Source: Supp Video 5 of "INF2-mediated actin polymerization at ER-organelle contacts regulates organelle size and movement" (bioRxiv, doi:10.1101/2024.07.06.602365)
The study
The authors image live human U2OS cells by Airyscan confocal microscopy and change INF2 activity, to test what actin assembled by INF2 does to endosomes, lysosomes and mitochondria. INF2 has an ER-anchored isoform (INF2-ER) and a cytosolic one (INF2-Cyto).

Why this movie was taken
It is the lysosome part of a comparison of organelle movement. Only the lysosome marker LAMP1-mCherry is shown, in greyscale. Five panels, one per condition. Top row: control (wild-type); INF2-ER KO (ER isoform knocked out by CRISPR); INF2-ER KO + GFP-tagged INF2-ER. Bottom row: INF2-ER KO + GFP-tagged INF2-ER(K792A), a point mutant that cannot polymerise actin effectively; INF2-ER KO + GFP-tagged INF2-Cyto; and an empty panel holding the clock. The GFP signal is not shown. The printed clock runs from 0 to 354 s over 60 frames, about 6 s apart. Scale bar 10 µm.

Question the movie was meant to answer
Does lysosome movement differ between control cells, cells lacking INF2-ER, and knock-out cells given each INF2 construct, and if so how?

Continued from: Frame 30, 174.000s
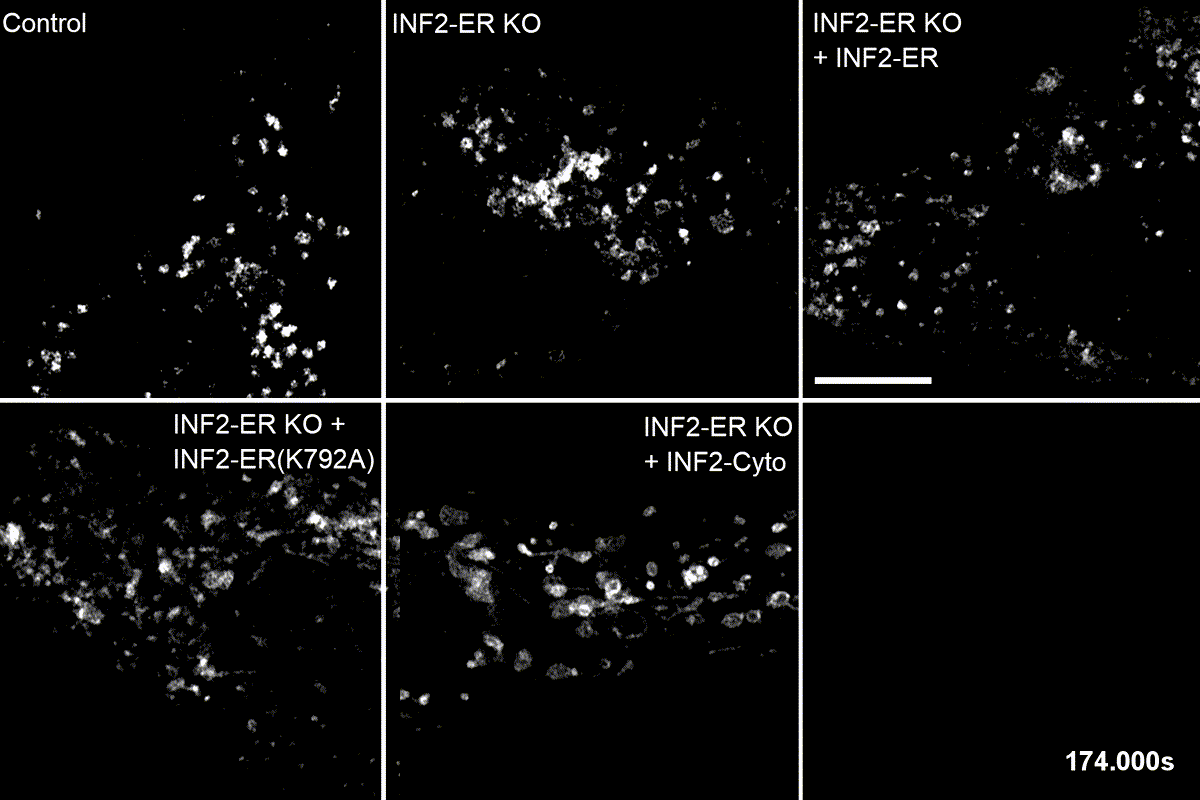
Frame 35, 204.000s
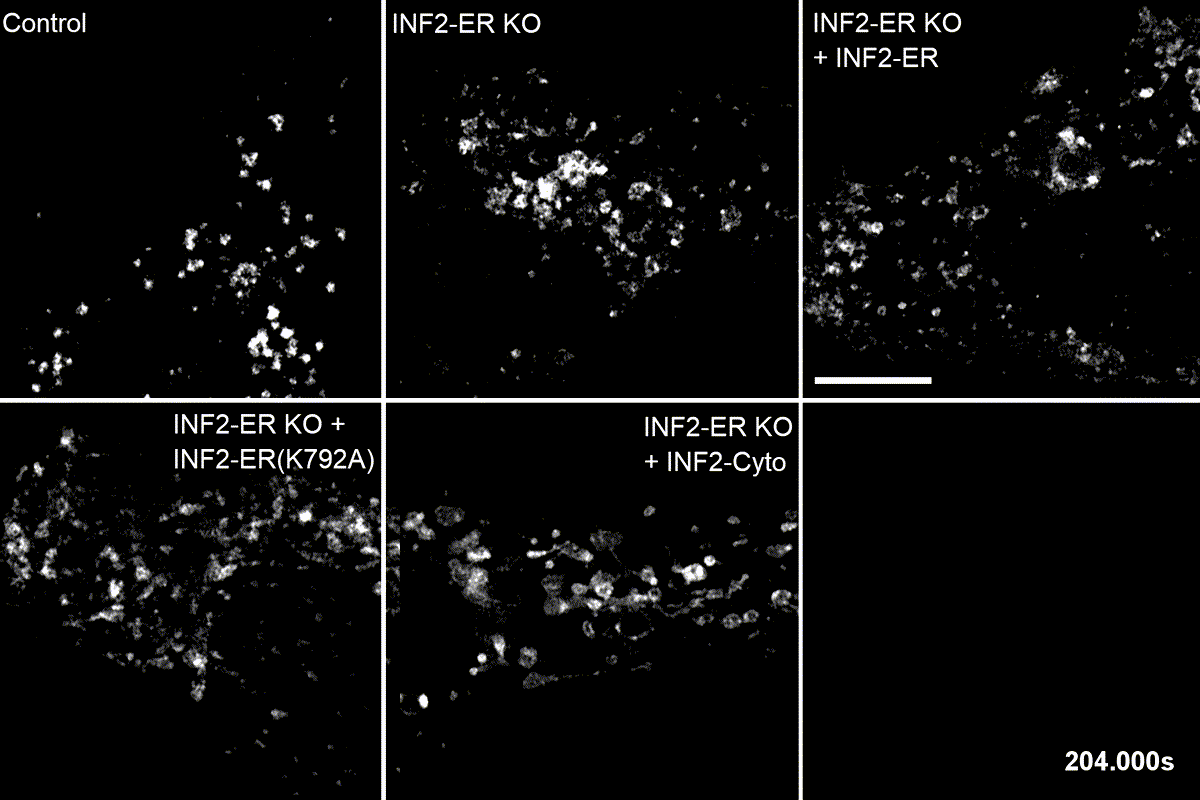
Lysosomes expressing INF2-Cyto still form and move tubules even though most swollen bodies stay put. Along the lower edge, a thin LAMP1 tail joins a swollen lysosome to a small elongated profile from about 180 s. The swollen body then backs away by about 2 µm while the far end hardly moves, and the tail stretches to roughly 8–9 µm by 204 s. Its persistence favours a membrane tubule stretched along a microtubule, although closely queued carriers remain possible. Cytosolic INF2 therefore does not block motor-driven deformation.

In the K792A cell, a bright clump at the far left holds until about 192 s, then gives way to an arc of smaller bodies. Surrounding lysosomes reshuffle at every sample, yet bodies beside the dark oval and at the cell's lower margin persist, again suggesting a tethered minority.

The knockout's oblique band also separates, leaving a rounded cluster beside a smaller group. Control lysosomes are mostly traceable, but the uppermost group spreads over several micrometres. With INF2-ER, the hazy ring-like patch stays anchored while left-hand neighbours rearrange, so restoring INF2-ER does not immobilise every lysosome.

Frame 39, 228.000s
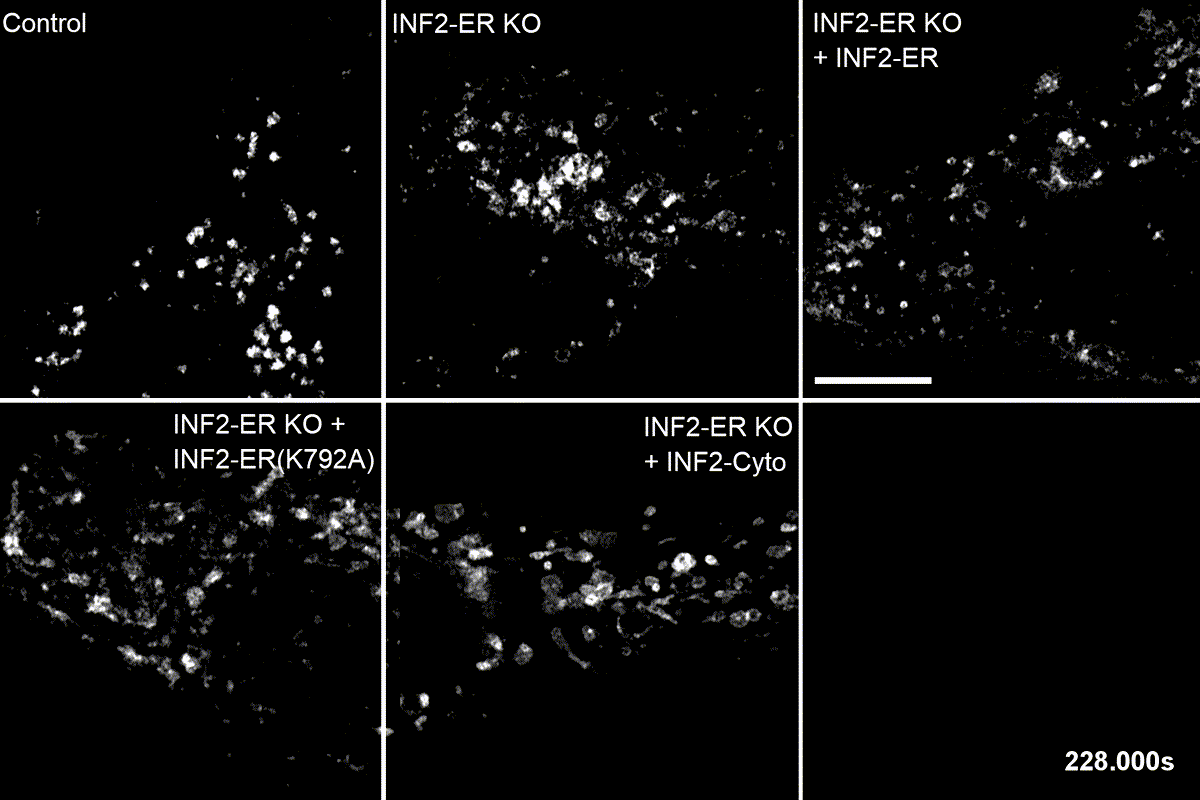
The lysosomal tubule in the INF2-Cyto cell shortens after its long stretch. The tail thins but can still be traced at 210–216 s, bows into an arc between the swollen body and its far end at 222 s, and by 228 s only a curved, elongated LAMP1 body is left. This order suits slackening and retraction, with membrane tension pulling the tubule in once motor pull weakens, although detachment of the far end or loss from the plane could contribute. Most swollen neighbours, including the largest ring beside it, barely move.

In the K792A cell, a file of lysosomes about 7 µm long forms at the upper left by 210 s and has gone by 216 s, and a compact bright body in the left-hand group is replaced by looser clumps. A rod-like profile above the dark oval lasts from 222 to 228 s, and lysosomes at the lower margin again stay put, supporting a tethered minority.

The knockout's core rejoins into an oblique band. Control lysosomes are calmer but not static: one lower-left group splits into two rows within 1–2 µm. With INF2-ER the hazy patch persists, its bright rim changing slightly.

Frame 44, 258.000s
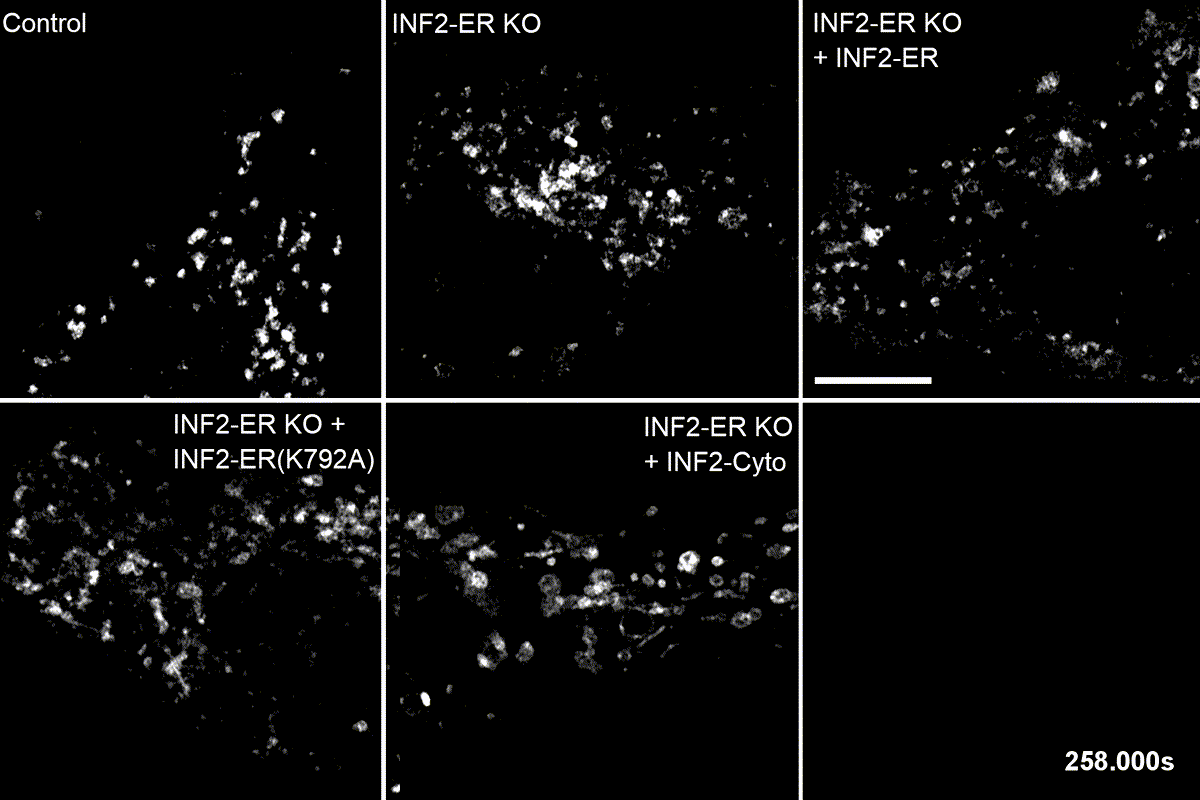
Elongated lysosomes in the INF2-Cyto cell can change shape while staying in place. The curved body left at the lower edge broadens by 240 s into a compact, irregular outline, and a small ring-shaped lysosome above comes to lie against it, so together they look like a loop about 3 µm across at 246 s and a two-part chain by 258 s. A retracted tubule relaxing into its parent body, then docking with a neighbour, would do this; fusion is not shown. Beside them the largest ring barely moves, while an elongated LAMP1 profile lies along its far wall at 246–252 s and a straight strand lies next to it by 258 s.

In the K792A cell, lysosomes line the lower-left margin, most clearly at 246–252 s, before that file fragments. The bright lower-margin group stays in the same neighbourhood but becomes branched by 252–258 s, so my "stay put" overstated its stability: tethering may hold the group while its members rearrange.

The knockout's core loosens and regroups, with a compact body persisting at its upper edge. Control lysosomes make smaller changes, including short files. With INF2-ER, a left-hand body brightens by 240 s and then holds position, as does the hazy patch, consistent with actin-dependent restraint.

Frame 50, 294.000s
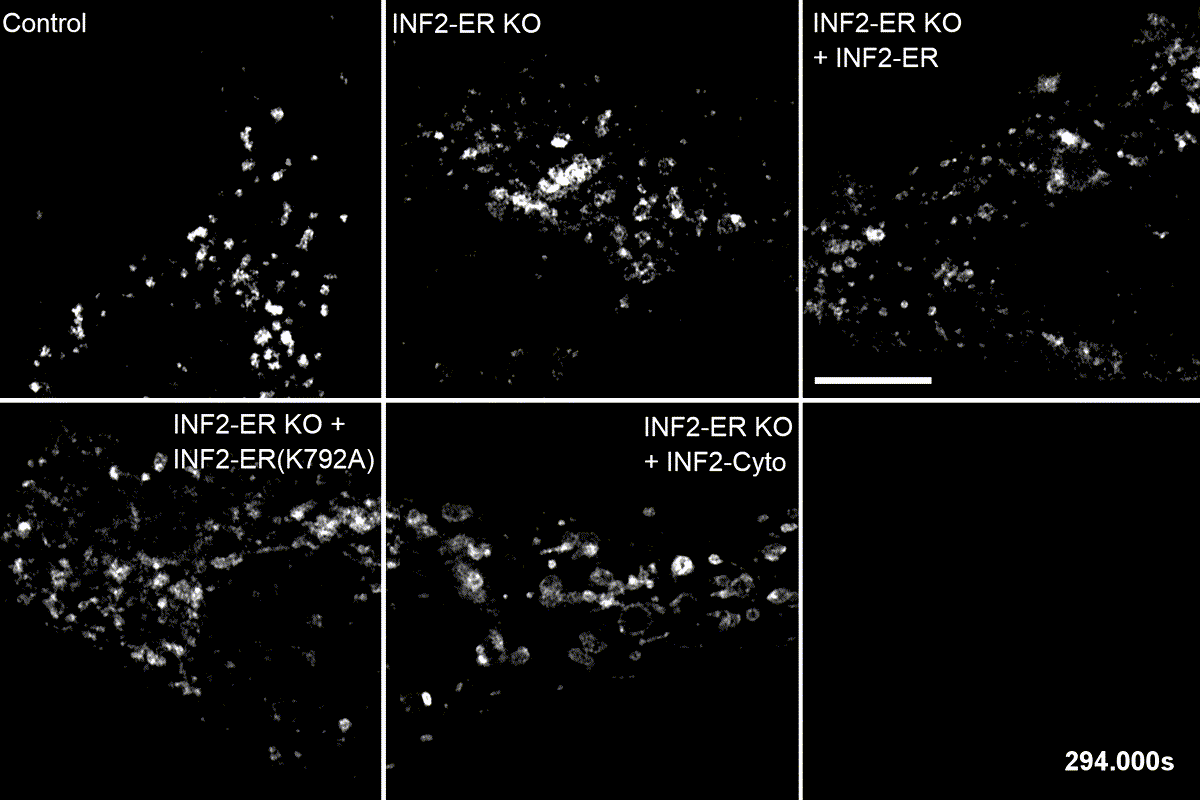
Lysosomes in the K792A cell again redistribute within single sampling intervals, while a few sites keep them. The branched lower-margin group has lost its branches by 264 s, and a curved file of LAMP1 bodies on the left lasts only until about 270 s before scattering. Bodies then crowd beside the dark oval, leaving the far left thinner. Thin strands run toward the cluster above the oval at 276 s and again at 294 s, when one is about 6–7 µm long, probably motor-drawn tubules or traffic on one microtubule track. That cluster persists throughout, so turnover of individuals can coexist with a stable gathering site.

In the INF2-Cyto cell, the faint ring, about 3 µm across and in nearly the same place since the first frame, grows more even in outline. Its endurance marks a single swollen lysosome or vacuole that is effectively anchored, while a separate thin strand lies beside it for most of the interval, so membranes side by side can differ greatly in mobility. The brightest ring hardly moves.

The knockout core condenses into a bright oblique band again, with hollow bodies in its neighbouring lobe. Control lysosomes only shift locally, one trio lining up into a short file. With INF2-ER, the hazy patch and bright left-hand body hold position, while small lysosomes between them start gathering by about 282 s.

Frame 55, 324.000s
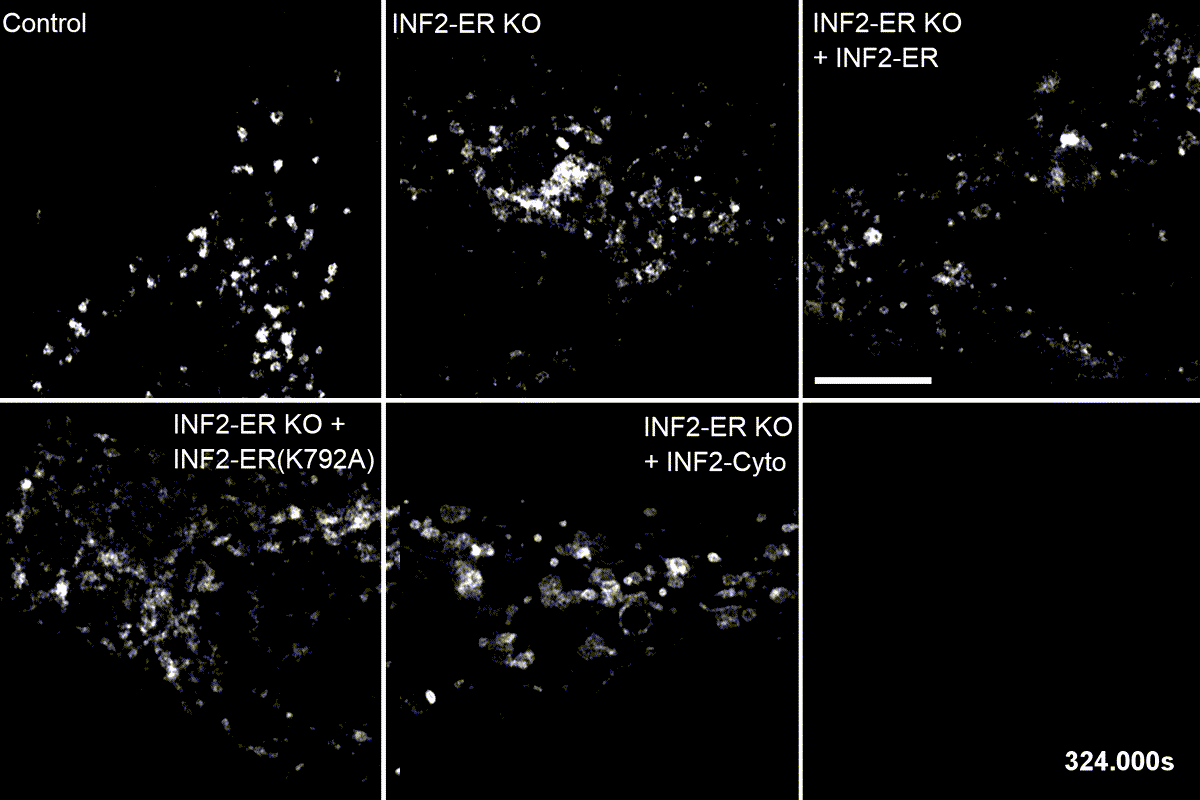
Lysosomes in the K792A cell still exchange places within one sampling interval. The strand running to the cluster above the dark oval is gone by 300 s, so it was more likely a passing tubule or brief traffic than a lasting bridge. The left-hand lysosomes draw into an uneven oblique band by 312–324 s, and a file at the far-left margin around 318 s soon breaks up. The cluster above the oval persists, as expected for a gathering site.

In the knockout, the core's distinct bodies pack into an irregular mass by about 306 s, while the lobe beside it briefly forms a lacy outline and then thins, again favouring reversible docking. Control lysosomes stay traceable: one upper pair separates by about 2 µm. With INF2-ER, the bright left-hand body and the hazy patch hold position, while the small lysosomes gathering between them tighten into a many-lobed group about 3 µm across by 312 s, so restored INF2-ER still permits local clustering.

In the INF2-Cyto cell, the anchored ring stays put and part of its rim brightens by 318–324 s, where neighbouring lysosomes press close. The strand beside it lasts until about 312 s, long enough to favour a tubule over scan smear.

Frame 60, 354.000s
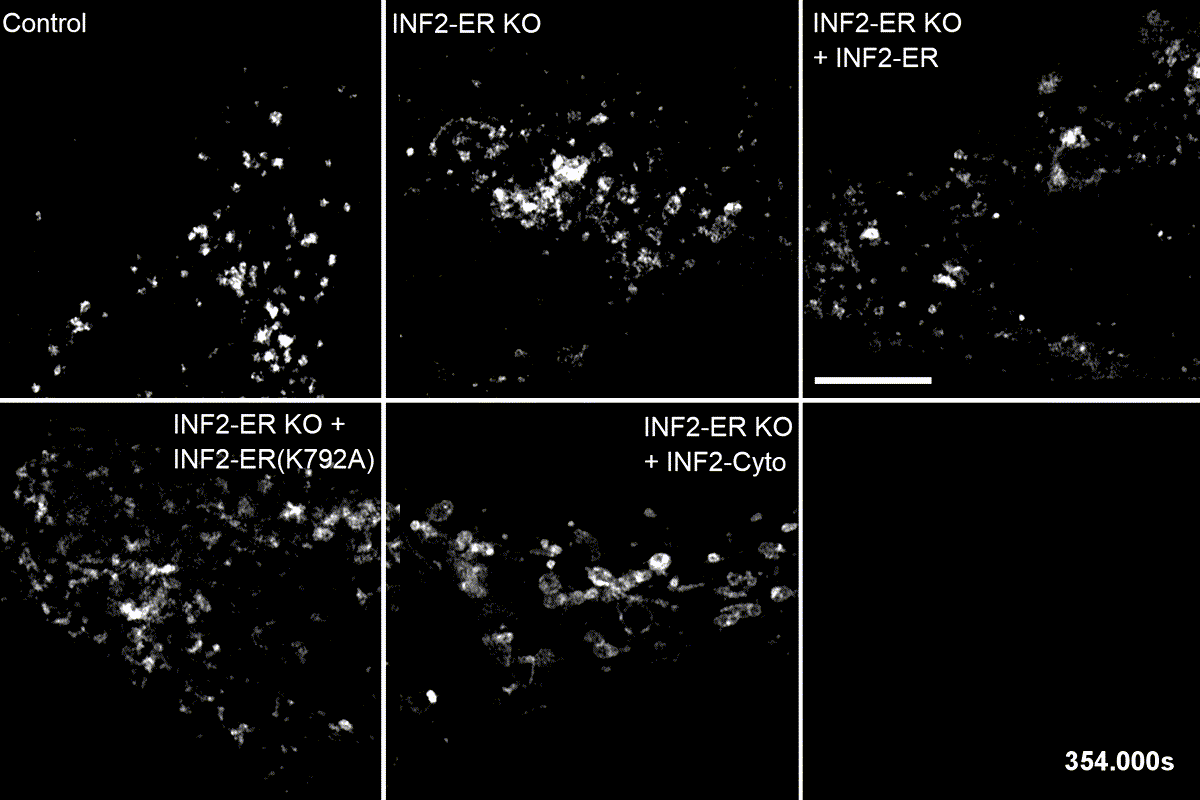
Lysosomes keep their condition-specific behaviour to the end. In the K792A cell, left-hand lysosomes form two files beside the dark oval at 330 s, spread into an irregular band and condense into bright clumps by 354 s, while the cluster above the oval persists. The far-left share of LAMP1 in this region is now about a third, so lysosomes have shifted some 3 µm on average toward the presumed nucleus.

In the knockout, a LAMP1 strand about 6 µm long lies among the outlying lysosomes, well away from the core, at 348 s and is a curved arc at 354 s, probably a tubule or lysosomes following a microtubule. Control lysosomes mostly shift locally, although several small ones gather into a tight group. With INF2-ER, the left-hand body and the many-lobed group hold, but the bright body beside the hazy patch loses compactness.

With INF2-Cyto, swollen lysosomes line up into a chain and thin strands appear, while the large ring, patchy but still recognisable, stays where it was at the start.

The typical 6 s step stayed near 0.1–0.2 µm in control, INF2-ER and INF2-Cyto cells, about 0.35 µm in the knockout and about 0.4 µm with K792A. Actin assembled by INF2 therefore probably limits lysosomal wandering, and the ER anchor may be dispensable. One field per condition, swelling with INF2-Cyto and no visible actin leave this unproven.

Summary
Motors carry lysosomes along microtubules, while tethers, organelle contacts and possibly actin hold them back, so each lysosome alternates between wandering, pausing and running. In control cells, LAMP1 bodies mostly shifted locally and stayed traceable, with occasional regrouping, such as three bodies converging by 48 s and loosening by 60 s. The knockout's lysosomes reshuffled more but kept a central cluster. A lobe beside it built a rounded assembly by 126 s that was loosening by 150 s, suggesting reversible docking. K792A lysosomes reorganised most, often within one 6 s interval, and shifted on average about 3 µm from the far left toward the dark oval, probably the nucleus, although a cluster above it persisted. With INF2-ER restored, the hazy patch and several bodies held their neighbourhoods while a small group gathered late. With INF2-Cyto, many lysosomes were swollen from the first frame and moved little; one ring about 3 µm across kept its place throughout. Yet thin carriers ran, and one tubule stretched to about 8–9 µm at 204 s, bowed at 222 s and was gone by 228 s. No condition stopped movement, so INF2-built actin would be at most a partial restraint.

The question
The movie answers partly. Matching the brightest bodies from frame to frame gives a median step per 6 s of 0.17 µm in control, 0.36 µm in the knockout, 0.12 µm with INF2-ER, 0.43 µm with K792A and 0.17 µm with INF2-Cyto. The knockout and K792A cells exceed the other three in every interval between notes. This suggests that actin assembly matters and that ER anchoring may be dispensable. Compact and swollen INF2-Cyto lysosomes step equally little, so swelling alone does not explain their steadiness. In a companion movie, dominant-active INF2-ER(A149D) cut the step to 0.06 µm per 5 s against 0.18 µm in its control, and with latrunculin B it was 0.18 µm again, supporting an actin-based restraint. It is not proof: each condition is one small field, crowding causes mismatches that can inflate or cap the steps, actin and expression are not shown, and in another companion movie a latrunculin-treated cell stepped no farther than its control (0.15 against 0.13 µm per 5 s).

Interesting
First, INF2-Cyto lysosomes are swollen, many with LAMP1 rings around dark lumens, though the knockout also has some hollow lysosomes. Excess cytosolic actin assembly might disturb fission or membrane recycling, or overexpression might stress lysosomes. The swelling is clear in this field; its cause is uncertain. Measure lysosome diameter against GFP level in many cells, with a K792A version of INF2-Cyto as a control.

Second, K792A lysosomes are more mobile than those in the plain knockout, and only they show a clear net shift. Formins work as dimers, so the mutant might poison the remaining endogenous INF2-Cyto, or cells may simply vary. My confidence in the cause is low. Compare tracked lysosomes after K792A expression in cells lacking both isoforms.

Third, thin LAMP1 strands come and go in INF2-Cyto and K792A cells, and one file outside the knockout's cluster lasted more than a minute, from about 96 to 162 s. Persistence favours motor-drawn tubules, and kinesins such as StARD9 are known to tubulate lysosomes (PMC10203878); shorter-lived strands could be queued lysosomes or scan smear. My confidence is moderate. Image faster with a microtubule marker and a lumenal dye, then depolymerise microtubules.

